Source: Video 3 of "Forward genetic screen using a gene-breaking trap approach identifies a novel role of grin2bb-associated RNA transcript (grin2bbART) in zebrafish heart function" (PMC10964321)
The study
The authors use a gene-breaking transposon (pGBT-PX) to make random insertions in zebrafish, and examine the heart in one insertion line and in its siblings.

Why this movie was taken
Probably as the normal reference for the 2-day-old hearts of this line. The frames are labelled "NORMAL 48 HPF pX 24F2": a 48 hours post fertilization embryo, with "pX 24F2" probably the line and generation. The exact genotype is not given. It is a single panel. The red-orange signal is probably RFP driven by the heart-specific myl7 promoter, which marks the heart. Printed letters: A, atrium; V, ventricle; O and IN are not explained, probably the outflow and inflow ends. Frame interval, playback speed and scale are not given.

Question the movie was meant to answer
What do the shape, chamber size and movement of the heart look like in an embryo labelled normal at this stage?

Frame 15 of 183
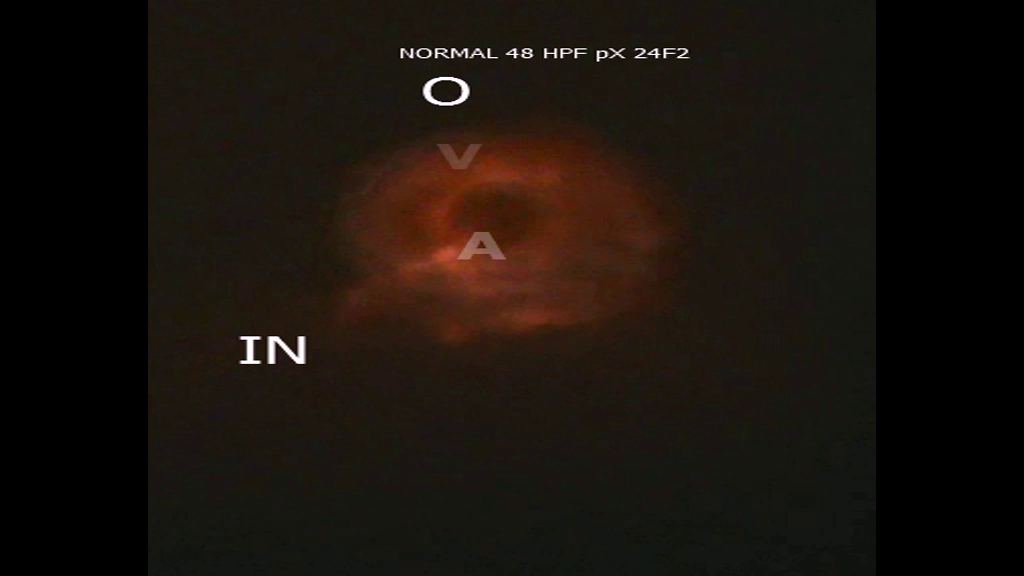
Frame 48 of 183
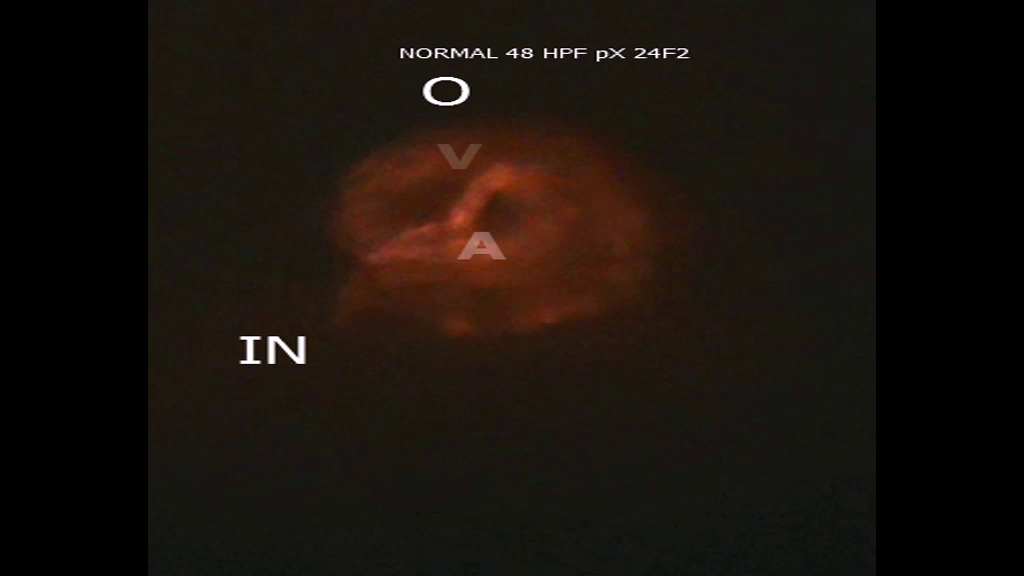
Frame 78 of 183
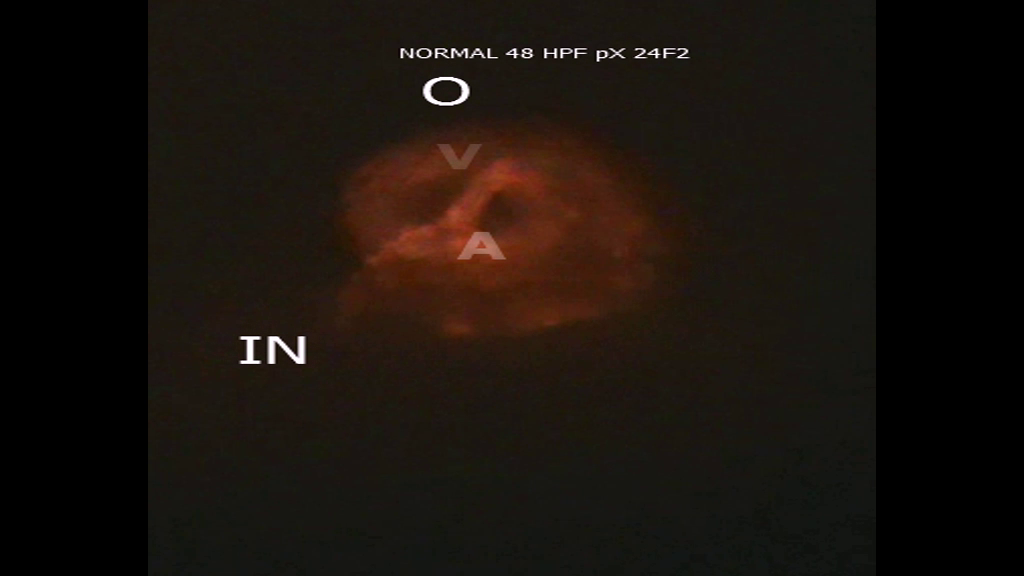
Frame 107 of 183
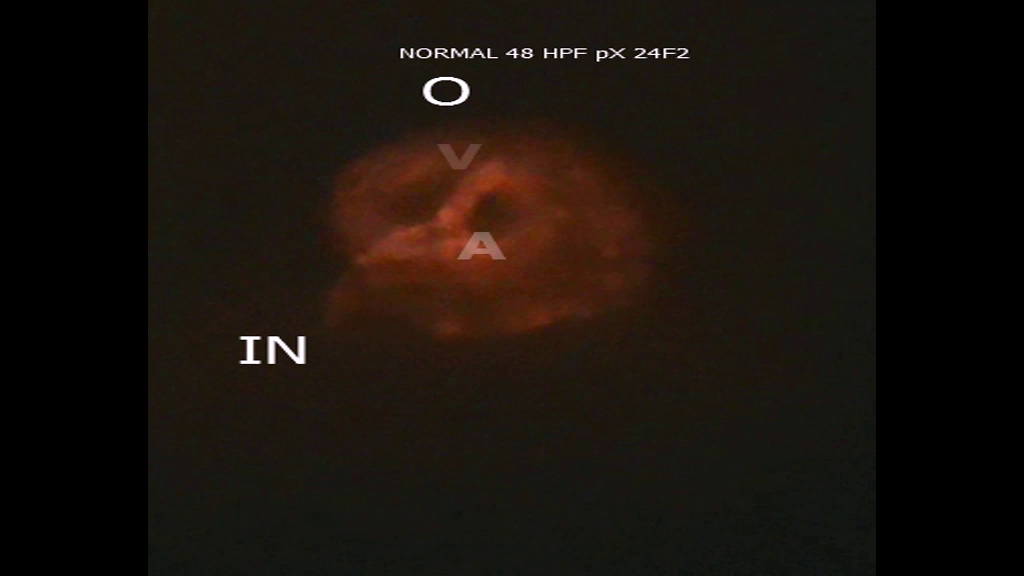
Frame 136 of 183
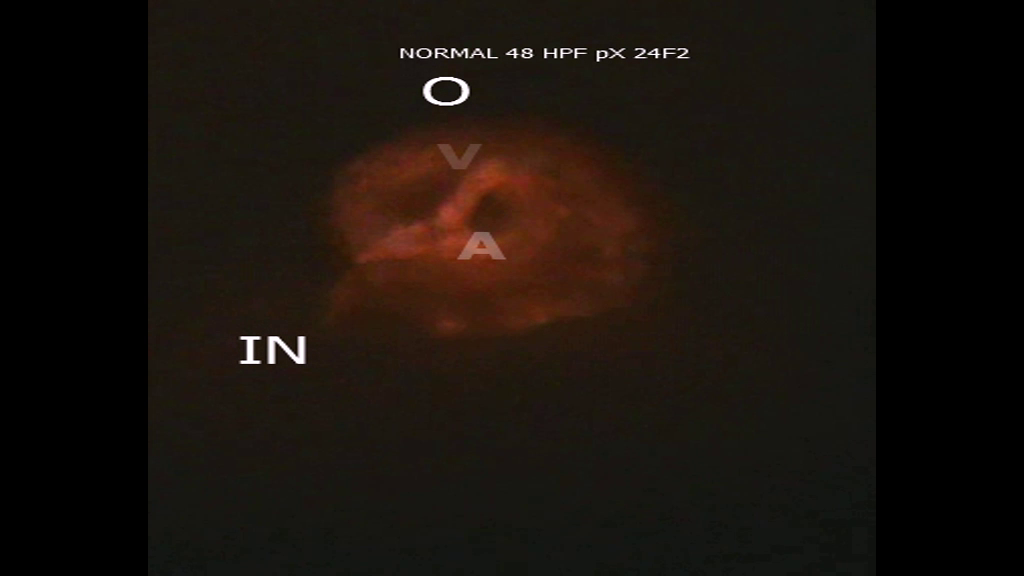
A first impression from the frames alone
The canal-region band is brightest at end-filling, before the ventricle shortens, and looks like a lip pushed into the ventricle. Seen: an isolated bright piece appears beside the hollow within about one frame of the open state (15 to 16, again 89, 162, 177), while the ventricle is at or near its widest. In the kymograph the brightest spot of each beat is at the start of the band's climb; the band then broadens and becomes less intense as the ventricle empties. This weakens the explanation in note 1 that the band brightens because ventricular cardiomyocytes shorten and thicken. A dim crescent and faint outer envelope lie beyond the piece, so it appears to sit inside the expanded ventricle. Established: the endocardium should not carry a myl7 signal, so a bright inner edge would be myocardium if the reporter is myl7-driven. Inference: atrial contraction may push the canal's muscular sleeve into the filling ventricle as a fold, or canal muscle may contract at the end of filling. Either could limit backflow before valve leaflets form. A wall turning edge-on into focus is the main alternative.

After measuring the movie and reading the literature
Fish heart's inner rim shifts each beat
In three young zebrafish hearts, a bright rim between the two chambers shifts towards the atrium each time the ventricle fills; it is not clearly brightest at that moment, and whether it closes the doorway or stops backflow was not tested.

What could not be tested comes first: these are projected widefield movies with no depth, flow or endocardial marker. Neither closure of the canal nor any effect on backflow can be shown.

The bright piece beside the hollow is real. In 12 of 12 complete beats of this one embryo it peaks 0 to 2 frames before the ventricle is widest, inside a darker crescent and dim outline. Saturation, exposure and repeated frames do not explain it.

That it is brightest then is not well supported. Peak intensity is higher at filling in 9 of 12 beats, by 5 grey levels on average and mostly in three beats when the heart had drifted. Contrast is higher in 5 of 12, and width-integrated brightness in 0 of 12. The first reader named the last result as a refutation. The band in shortening may include overlapping ventricular wall, so the two maxima need not be one structure.

Motion is the firmer result. In 12 of 12 beats the piece is at its atrial-side extreme within one frame of its peak, and the hollow moves with it. In Video2, a normal sibling, both rims of the slit shift together towards the inflow in 8 of 8 beats. In Video4, probably a mutant, both shift towards the atrium in 7 of 7 events. In these three embryos the simplest reading is a canal ring carried towards the atrium while part of the ventricle expands past it, its wall sometimes seen edge-on. The identity of the rim is inferred from the reporter and position.

Several measurements limit this. In Video2 one rim brightens in 8 of 8 beats and the other dims in 8 of 8, and in Video4 brightness hardly changes, so brightness depends on view. Rim separation in Video2 is steady in 7 of 8 beats. The hollow halves from its open state, but is only 10-25% smaller than in shortening. The upper outer edge in the main movie moves with the piece by 5-9 px, so whole-heart movement contributes, and Video4 timing to end-filling is unresolved.

The source paper's text passages, Figures 1 and 3 and Figures S1 and S2 do not report this. The nearest opened paper describes brief endothelial contact at the zebrafish junction at 40 hpf, limiting reverse flow; sphincter action of the valveless canal is in a review. What remains is a counted rim excursion at about 48 hpf, an expected case of known mechanics. Gated three-dimensional imaging with flow would decide the rest.

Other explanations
(1) Active fold or sphincter of canal muscle limiting backflow: for, the hollow halves from its open state and sphincter-like action is in print; against, it is only 10-25% smaller than in shortening, rim separation in Video2 does not shrink, no flow marker. As main cause about 15%. (2) Ordinary wall turning edge-on or passing through focus, or whole-heart movement: for, opposite brightness of the two Video2 rims in 8 of 8 beats and downward shift of the upper outer edge; against, a dim outline lies outside the piece. About 18%. (3) Muscle shortening and thickening: fits the larger integrated signal in shortening in 12 of 12 beats, not the sharp first peak, which precedes widest filling. (4) Labels, exposure, duplicated frames: below 3%.

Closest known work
Nearest: PMC8779957 (opened, passages): zebrafish about 40 hpf; the endothelial walls of the AV junction touch briefly each cycle, and longer closure limits reverse flow. Same junction and animal; differs in marker (endothelium), age, and in placing the contact at the end of ventricular systole, not at end-filling. PMC6463132 (opened, passages): review, AV canal acts as a sphincter before valves form. PMC2773122 (opened, passages): reversing flow largest at the canal, 36-58 hpf, so the canal is not tight at this age. PMC13025464 (opened, passages): from about 50 hpf the cushions prevent backflow. PMC3751826 and PMC8794269 (opened, passages): canal shear; leaflets at 72 hpf. PMC7052588 (not opened, abstract): AV plane displacement in pigs. Left as new: only the counted excursion of a red rim towards the atrium at about 48 hpf, in three embryos; I did not find it in print in eight searches, which do not cover closed papers.

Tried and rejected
Uniquely brightest moment: rejected (contrast 5 of 12, integrated 0 of 12). First ventricular edge measure used a black-bar background and was noise; redone in a check. Upper-edge measure: moved opposite to expansion. Hole tracker failed in Video2 phases 10-13, so no closure claim. Video4 area could not date end-filling. My earlier statement that brightening repeats in both other movies is withdrawn.

